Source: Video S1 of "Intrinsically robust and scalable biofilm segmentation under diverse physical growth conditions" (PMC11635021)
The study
The authors grow biofilms of the bacterium Bacillus subtilis (NCIB 3610) in two physical settings, on agar and submerged in a microfluidic chamber under flowing medium, and compare where and when the nitrogen stress response is expressed as they grow.

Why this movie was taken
It is part of the basic description of biofilms in the microfluidic device. Single panel. Orange is PnasA-yfp, a transcriptional reporter driven by a promoter that the nitrogen regulator TnrA upregulates; gray is overlaid phase contrast. No mutation of the nitrogen response is stated. The biofilm expands from a cell trap in a chamber 3 mm x 3 mm wide and 6 µm high, with a lower ceiling (0.65 µm) at the trap. The dark square at lower left is not labelled. 30 °C, 10x objective, one image per 10 min. The clock (hours:minutes after cells were loaded) runs from 30:00 to 54:00; 33:20 and 33:30 were skipped for media replenishment. Scale bar 100 µm.

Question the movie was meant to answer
How is the nitrogen stress reporter signal distributed in space and time as a submerged biofilm grows?

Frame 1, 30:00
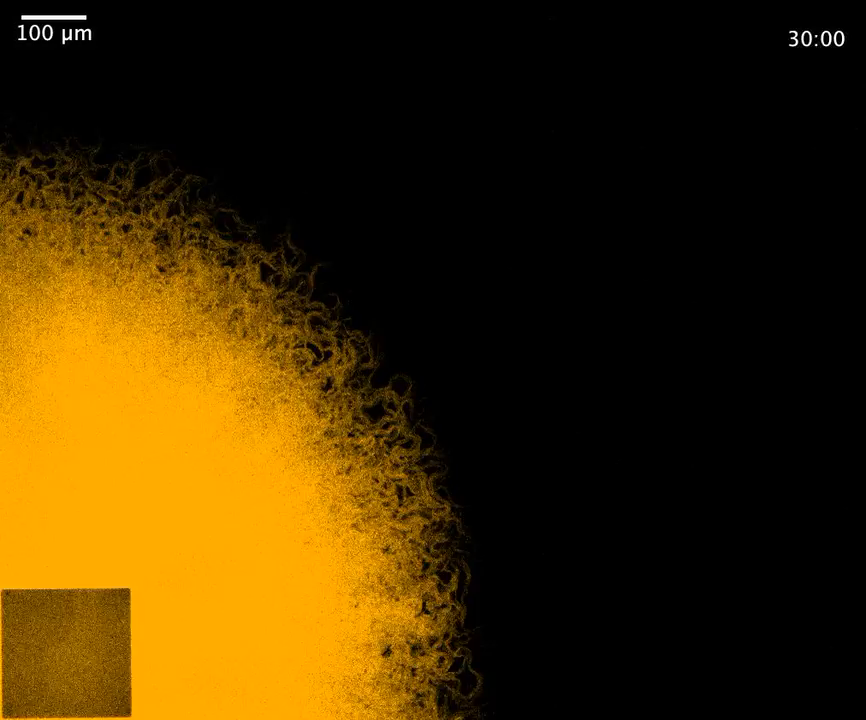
A *Bacillus subtilis* biofilm is growing outward from cells pinned in a trap whose ceiling is about as low as one cell is thick, into a chamber where cells can stack several layers deep and medium flows past the edge. Cells at the rim meet fresh medium first, while those inside depend on whatever diffuses past their neighbours. From other work, when glutamine is plentiful, feedback-inhibited glutamine synthetase sequesters TnrA; when nitrogen runs short, TnrA is freed and activates genes such as *nasA*, needed for nitrate assimilation (PMC4475385). PnasA-yfp therefore reports nitrogen limitation, though stable YFP may also record past stress. The movie asks where and when that response appears as the biofilm expands.

By 30 h the colony reaches roughly 0.6–0.8 mm from the trap's centre, and the reporter is already on through the interior, where signal saturates and hides any internal differences. It falls toward a rim of looping, loosely packed strands, probably chains of unseparated cells. Lower expression in better-fed cells would explain that decline, but so would fewer cells in the light path. The dim square is probably the trap itself, where a single cell layer gives less YFP, rather than a nitrogen-replete core. The medium beyond has no visible biofilm yet.

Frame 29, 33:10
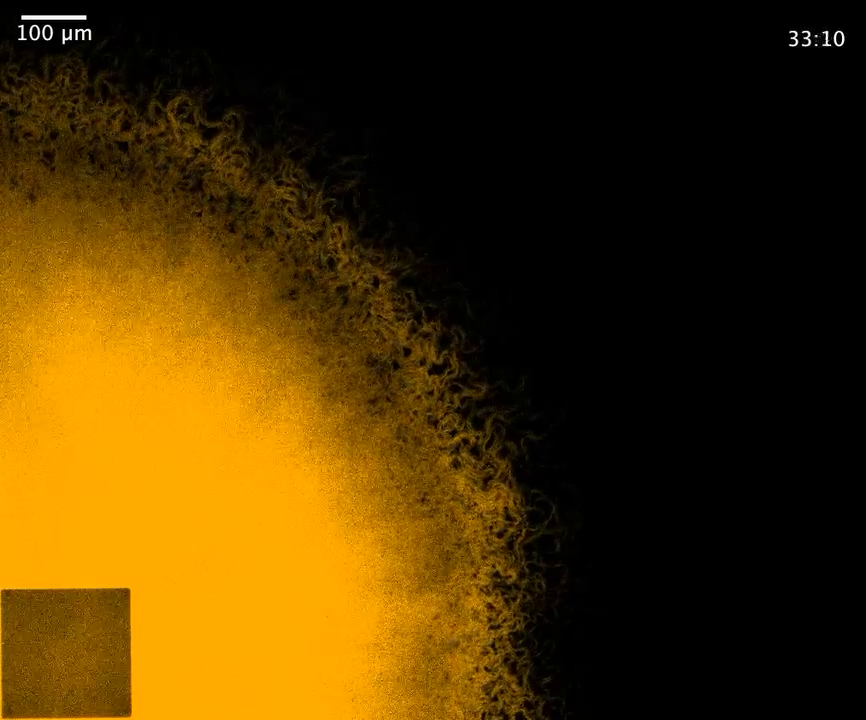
The biofilm keeps advancing, and the cells just behind its front gain little PnasA-yfp signal even as they pack together. The rim moves outward by roughly 105–135 µm in about three hours, slowly in the first hour and faster afterwards. The strongly reporting interior does not keep pace, so a dim band opens between it and the looping strands at the edge.

That band weakens the cell-number explanation for the earlier decline. Its gaps are closing, yet it ends up no brighter than the looser strands outside it, so signal per cell is probably lower there. Places just inside the old rim brighten until about 32:00 as cells fill them, then slip by roughly 6–11%; the trap dims about 6% over the same time, so little of that loss belongs to the band alone. Probably these cells divide with little *nasA* promoter activity, so growth dilutes YFP made earlier; the rim strands may carry older YFP.

The interior stays saturated, consistent with persistent nitrogen limitation or retained YFP. The trap stays dim, as expected for a thin cell layer.

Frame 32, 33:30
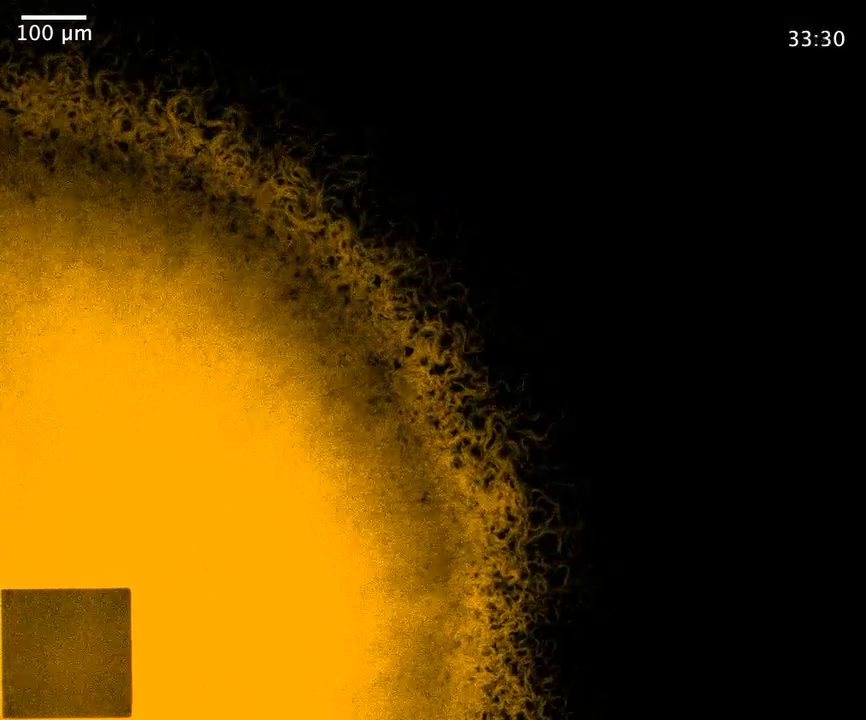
The biofilm almost stops spreading while its rim cells show more PnasA-yfp. Chains and gaps at the rim shift outward by only about 2 µm in these twenty minutes, against about 5 µm in the twenty before, so expansion has slowed as the recording reaches the reported break for medium replenishment. The three-part pattern holds: a strongly reporting interior, a low-signal band behind the front, and a rim of strands.

The rim's brightest strands gain about 15–25%, mostly in the last step, whereas the band changes by only a few percent. The band therefore looks darker mainly because its outer neighbour has brightened, not because its own cells lost YFP. Renewed *nasA* expression at the edge could raise the rim, but so large a share of the rise within ten minutes is fast for a transcriptional reporter. The clock is close to the medium change, so unrecorded time, altered flow or tighter packing may have contributed.

The interior remains saturated and its bright margin barely shifts, giving no sign that its reporter has been lost.

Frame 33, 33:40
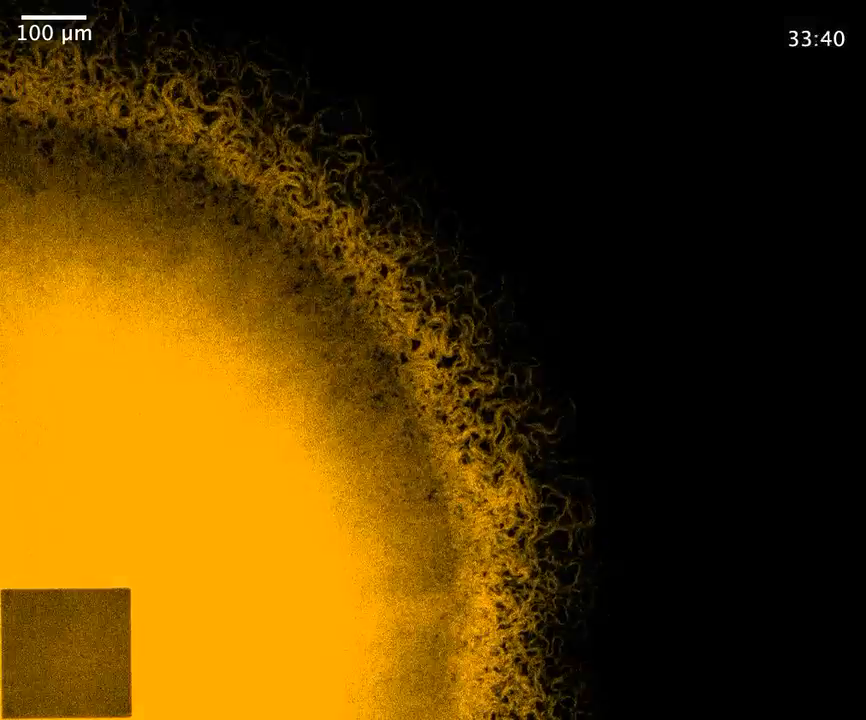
The biofilm stretches outward in a single step. Recognisable gaps between the cell chains keep their shape while shifting about 15–19 µm away from the trap, which stays fixed, so chains are carried along together rather than crawling or being washed loose. The shift grows with distance, from about 5 µm at the interior's margin to 12 µm in the low-reporter band and nearly 19 µm in the outer rim, so the whole sheet spreads instead of sliding as a block.

This is about eight times the movement of the previous twenty minutes, too sudden for a change in division rate. Unrecorded time at the medium replenishment, or a mechanical stretch as flow was interrupted and restored, probably accounts for most of it.

PnasA-yfp brightens by roughly a quarter in the rim strands, while the band and the shoulder next to the interior hardly change, so the step between band and rim becomes clearer. If time is missing, some of that gain could be new *nasA* expression at the edge. The reporter pattern itself is unchanged: high inside, lowest behind the front, moderate at the rim.

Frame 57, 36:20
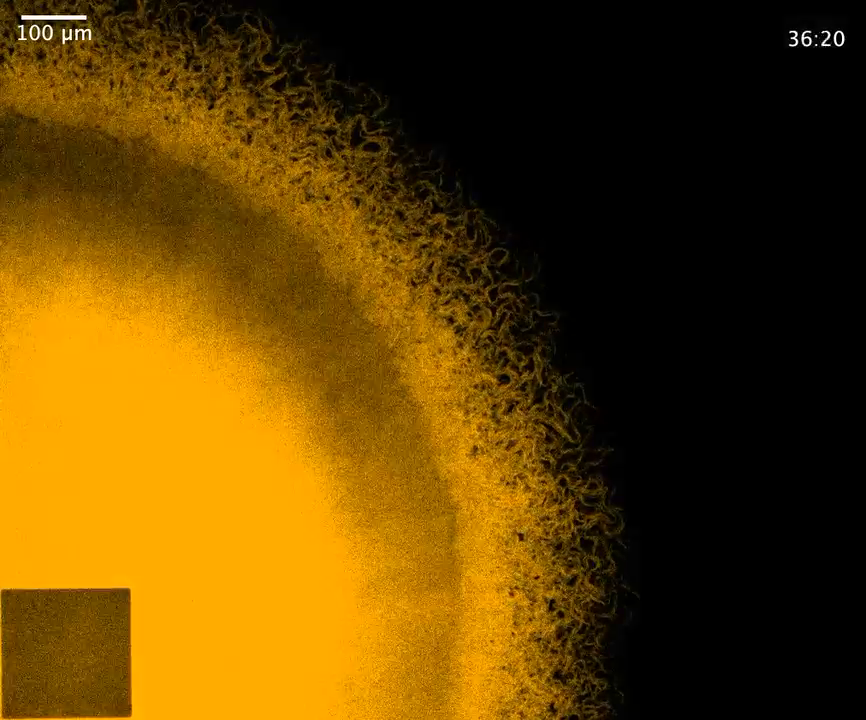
The biofilm keeps expanding while cells behind its edge build a bright PnasA-yfp ring. The outermost chains advance roughly 70 µm in under three hours, about three quarters of the rate before the medium change. Behind them, gaps close and the inner rim becomes a nearly continuous sheet whose signal rises by more than a third. Its brightest strands gain only about 10–25%, so packing explains much of the rise and new *nasA* expression perhaps the rest. Some remaining gaps there barely move late in the interval while the outer strands advance, so division within the rim itself probably drives much of this spread.

The low-reporter band becomes smoother. Near the trap's level it brightens by about 30% as its gaps fill, and farther round it changes little, so dilution is not the main process there now. Its outer border stays nearly fixed and sharp although cells on both sides are packed. Nutrient diffusion should give a smoother change, so the border may separate cells with different expression histories, or layers of different thickness.

The trap and the interior's margin dim by about 15% and 6% shortly before the end, too quickly for stable YFP to be diluted, so I would not read this as relief from nitrogen stress.

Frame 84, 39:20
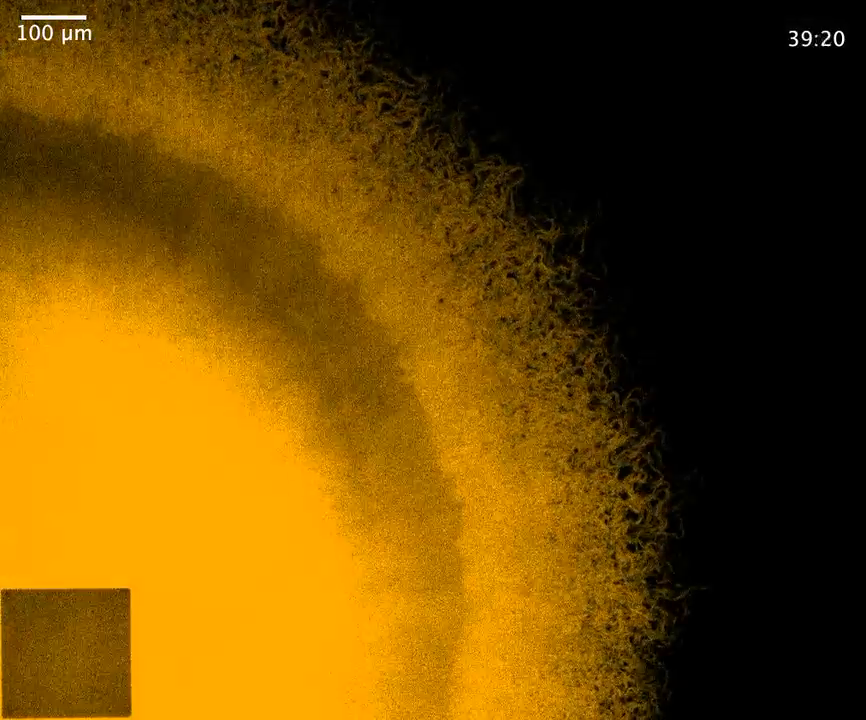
The biofilm's bright ring reaches its peak while the front is slow, then fades a little as the edge speeds up. PnasA-yfp in the ring rises another 15% by about 36:50, while the front gains only some 20 µm in the first hour; over the next two hours the front advances a further 60–70 µm and the ring loses about 10%. Nitrogen limitation at a slowly growing edge, followed by dilution of YFP in cells dividing with little new *nasA* expression, would fit this order. Part of both changes is shared with the trap, so they should not be read as expression alone.

A recognisable gap within the rim drifts outward only about 35 µm before fading from view, so displacement grows toward the edge, as expected if cells divide throughout the rim. Cells newly added outside the ring form a smoother sheet that carries less signal than the ring does, despite close packing.

The low-reporter band barely moves, its ragged outer border shifting by less than 10 µm. It is falling behind the front, so it does not track a fixed distance from fresh medium. It looks more like a mark left in the cells that filled this zone around 33 h. The saturated interior shows no clear change.

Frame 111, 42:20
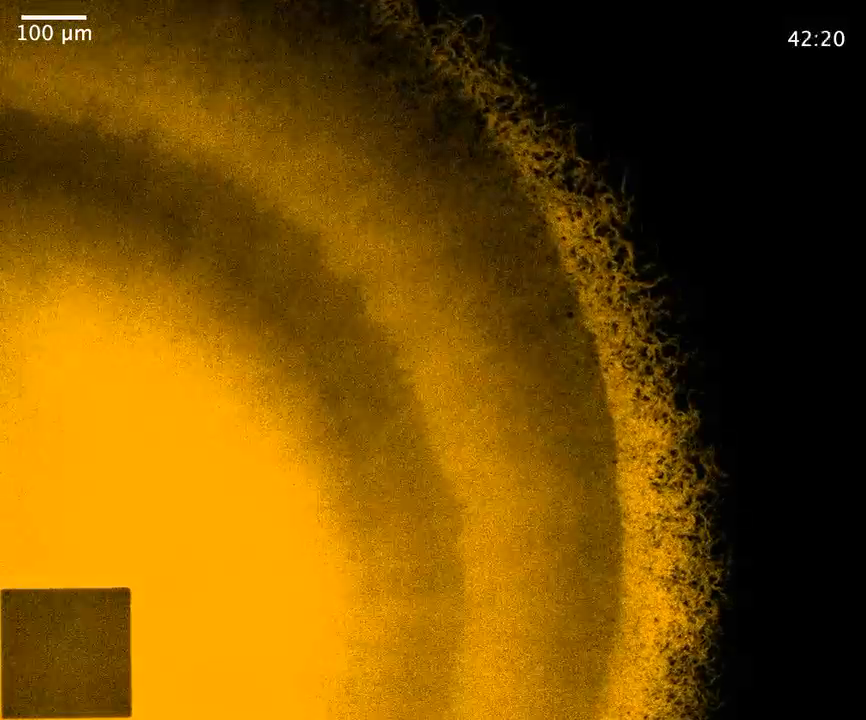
The biofilm lays down a second low-reporter ring, then switches on PnasA-yfp outside it. Cells in the outer sheet close their last gaps and their signal stops rising from about 40:40. By 41:20 a sharp border separates this sheet from the looser strands outside. The border then stays nearly fixed while those strands brighten by about 45%. They pack only slightly over that time, so more cells in the light path cannot explain most of the rise; renewed *nasA* expression at the margin probably does. The front advances about 80 µm near the trap's level, and only about 10 µm in the last hour, so the edge again slows as its reporter rises, as it did around 36–37 h.

In a companion movie of a similar biofilm, phase contrast shows no rings of cell density, and a second fluorescent reporter varies far less than PnasA-yfp does across its rings, which argues against layering as their cause.

The bright ring between the two bands has not brightened, so the new pulse is confined to the margin. The trap dims about 15%, again too quickly for YFP dilution. In agar biofilms, nitrogen stress and sporulation also alternate in concentric rings (PMC9426452), so a rhythmic response is a serious possibility here.

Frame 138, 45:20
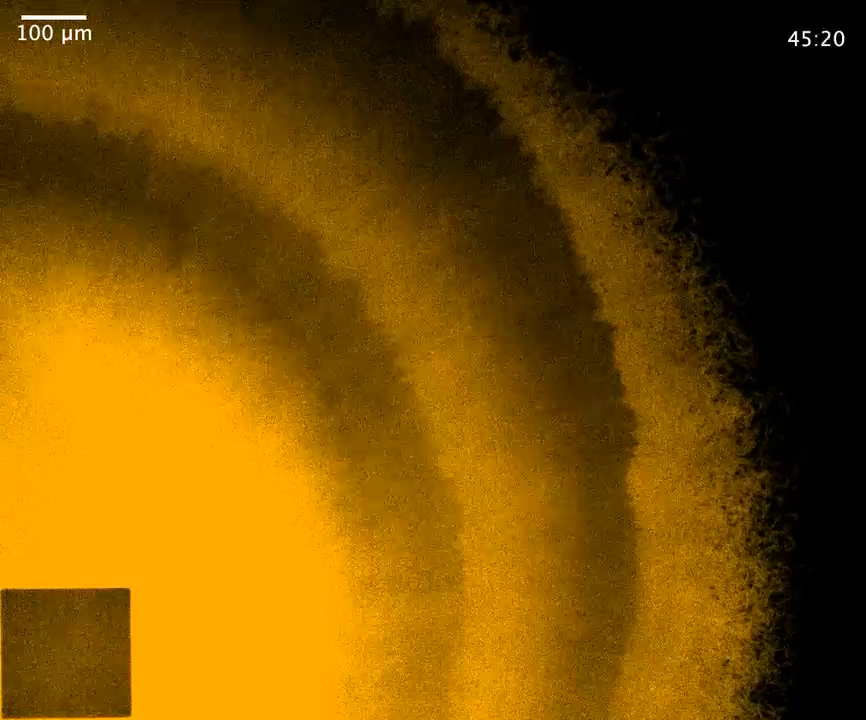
The biofilm's rim completes its pulse of PnasA-yfp and then speeds up, thinning the signal out. Strands at the margin are brightest around 42:40–43:00, when the front gains only about 10 µm in an hour. Their signal then falls by roughly a quarter as the front accelerates to about 45 µm in the last hour, some 90 µm in all at trap level. Meanwhile cells behind it close the gaps between strands, forming an almost continuous sheet that is duller than the strands it replaced. Lower signal despite closer packing suggests less YFP per cell, probably because better-fed cells divide with little new *nasA* transcription.

The second low-reporter band darkens gradually, at a pace compatible with dilution. Its outer border drifts about 30–40 µm and becomes scalloped, like the first band's. Both bands fade gently inward but end abruptly outward, and both were left behind by the front. They therefore look like marks set in particular cells during expansion, not a readout of present distance from medium.

The inner ring and saturated interior change little, so the oldest cells show no clear sign of relief.

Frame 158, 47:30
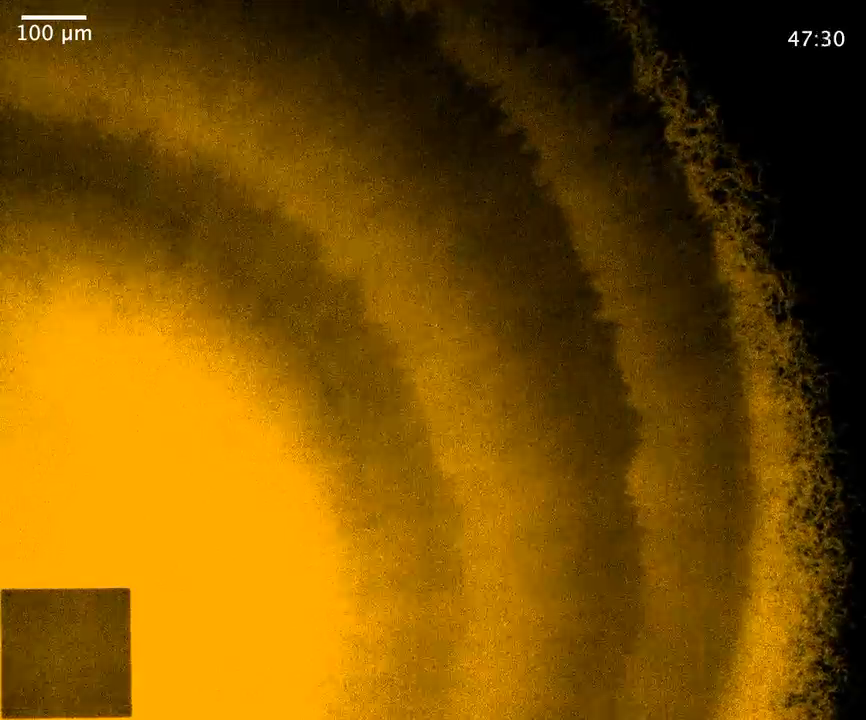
The biofilm lays down a third low-reporter ring, so the banding is a repeating product of expansion. Cells close the last gaps in the outer sheet and lose PnasA-yfp signal over the first hour; by about 46:40 a border appears behind the rim, clear by 47:10. It lies roughly 20–45 µm inside where the edge stood at 45:20, while the front has moved on about 100 µm at trap level.

The chains outside it begin to brighten again, most near trap level, from a low around 46:00. Dimming inside fits dilution of YFP by growth, and the rise outside repeats the start of the pulse that peaked near 42:50. Packing changes little as the strands brighten, so renewed *nasA* expression is the likelier cause.

The three borders now lie about 280–315 and then 160 µm apart, but their spacing depends on how fast the edge was moving as well as on timing. The margin was brightest near 36:50 and 42:50, about six hours apart, so a regular rhythm remains possible. No medium change is reported near the last two borders, so replenishment alone cannot explain them. The older borders hardly move, and the interior stays saturated.

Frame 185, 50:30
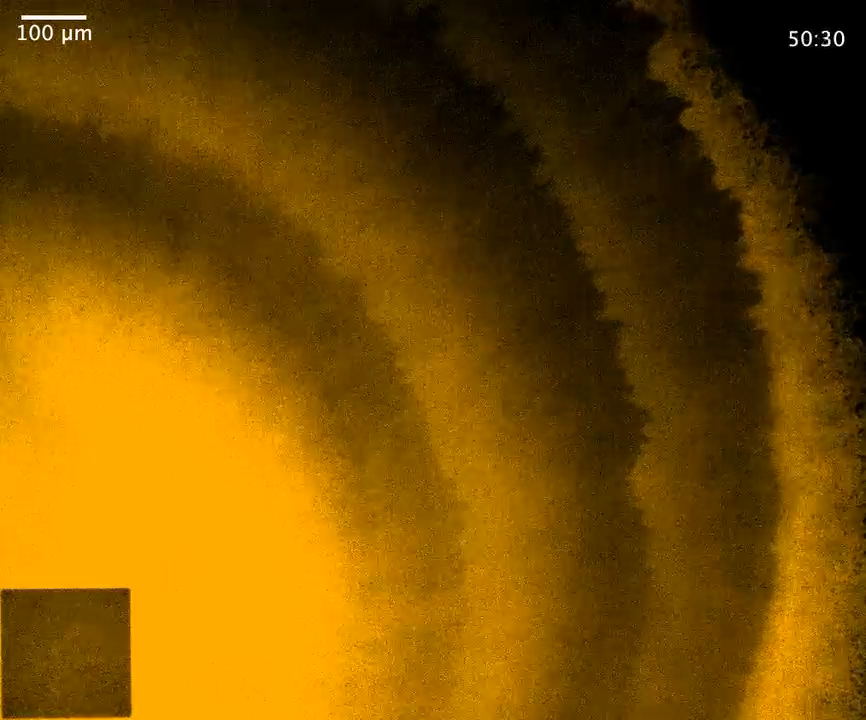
The biofilm's edge slows while its rim goes through another pulse of PnasA-yfp, which fades as spreading picks up. At trap level the front advances only about 20 µm in the first hour and leaves view near 49:00; farther round the margin it slows to under 20 µm per hour around 48:00–48:45, then moves at roughly 25–30 µm per hour. Cells in the rim carry their strongest signal around 48:30–49:00, then become duller even as the gaps close into a nearly continuous sheet.

This peak comes about six hours after the one near 42:50, which itself followed the first ring's peak near 36:50 by about six hours, and each fell in a slow spell of the front. Rising signal while packing hardly changes suggests renewed nitrogen limitation at the edge; the later loss fits dilution with little new *nasA* transcription. In other *B. subtilis* biofilms, growth oscillates as edge cells depend on ammonia made by interior cells that need glutamate (PMC7101430), which might set the rhythm here.

The third border moves outward about 45 µm, the second only 5–10 µm, so growth is concentrated in the outer zone and carries the newer mark along. The low-reporter band behind the third border keeps darkening; the interior remains saturated.

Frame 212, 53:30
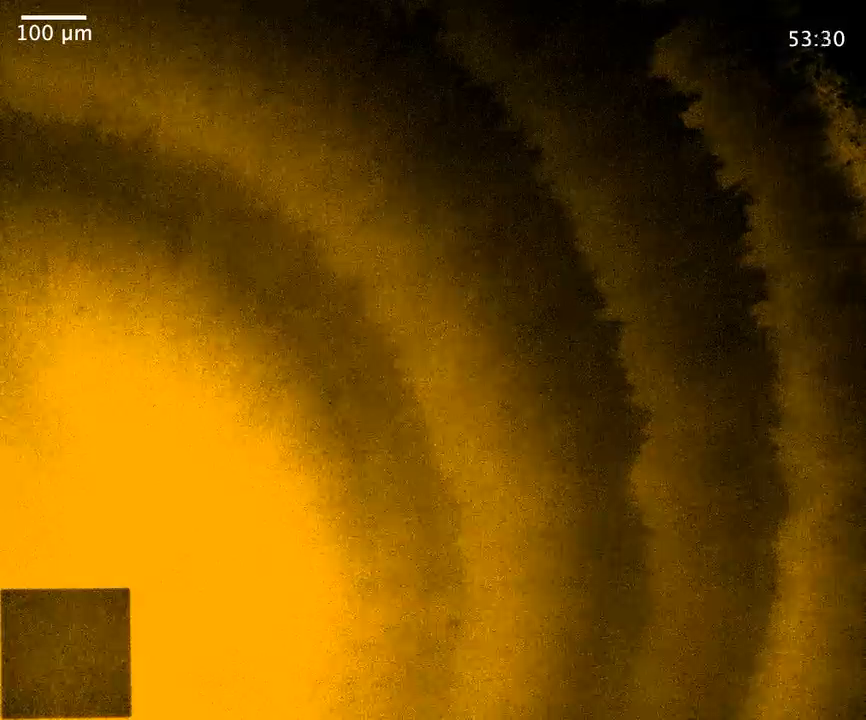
The biofilm lays down a fourth low-reporter ring, visible only in the part of its margin farthest from trap level because the front elsewhere has left view. The edge first spreads by about 50 µm by 51:30, and faster still to 52:00, while PnasA-yfp falls in the rim as its gaps close, as dilution in dividing, well-fed cells would predict. The outermost strands are also dim then. By about 52:00 a border separates the new smooth sheet from looser strands, and the front slows to roughly half its speed while those strands pack and brighten through 53:30. Individual strands become several times brighter, so accumulating cells are probably not the whole story; renewed *nasA* expression, as in the earlier pulses, fits better.

Borders near 41, 46–47 and 52 h are about 5–6 h apart, close to the six hours between the earlier peaks of the rim. Slow, brightening spells and fast, dimming spells thus keep alternating, as a roughly regular oscillation at the margin would produce.

The third border now moves only about 10–15 µm and stays jagged, so this mark is being left behind like the older ones. The interior remains saturated.

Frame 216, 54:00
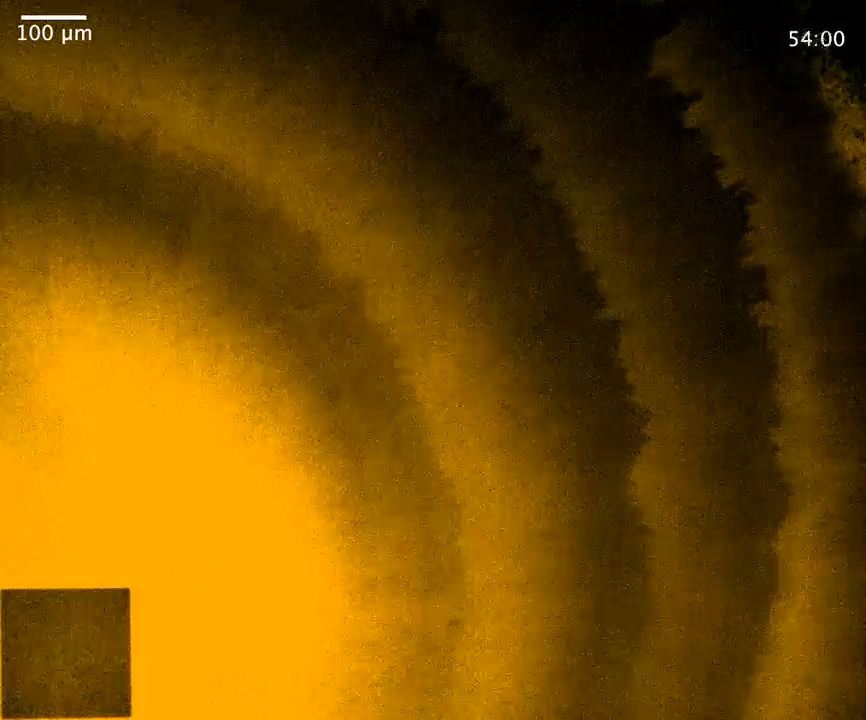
The biofilm's reporter pattern barely changes in this last half hour. The three older borders keep their jagged outlines in place, and the newest one shifts by only about 6 µm. Beside it, the few rim strands still in view fill in a little more, but the brightest of them no longer gain signal. Half an hour is short against the roughly six hours between pulses, so near-stillness is expected and does not show that growth has stopped.

Over 24 h, cells near the trap kept the strongest PnasA-yfp signal, while the spreading margin left successive weaker bands, each fading inward and ending sharply outward. That fits persistent nitrogen limitation inside and alternating phases at the edge: slow growth with new *nasA* expression, then fast growth that dilutes the YFP. The companion movie, where cell packing shows no rings and a second reporter almost none, makes uneven layering an unlikely cause, though it is another biofilm. Older cells did not hold all their signal: the unsaturated trap has dimmed by about a quarter since 30 h and the inner ring by about as much since 37 h. Bleaching, slow YFP loss or mild relief could explain that, and saturation hides how the rest of the interior changed.

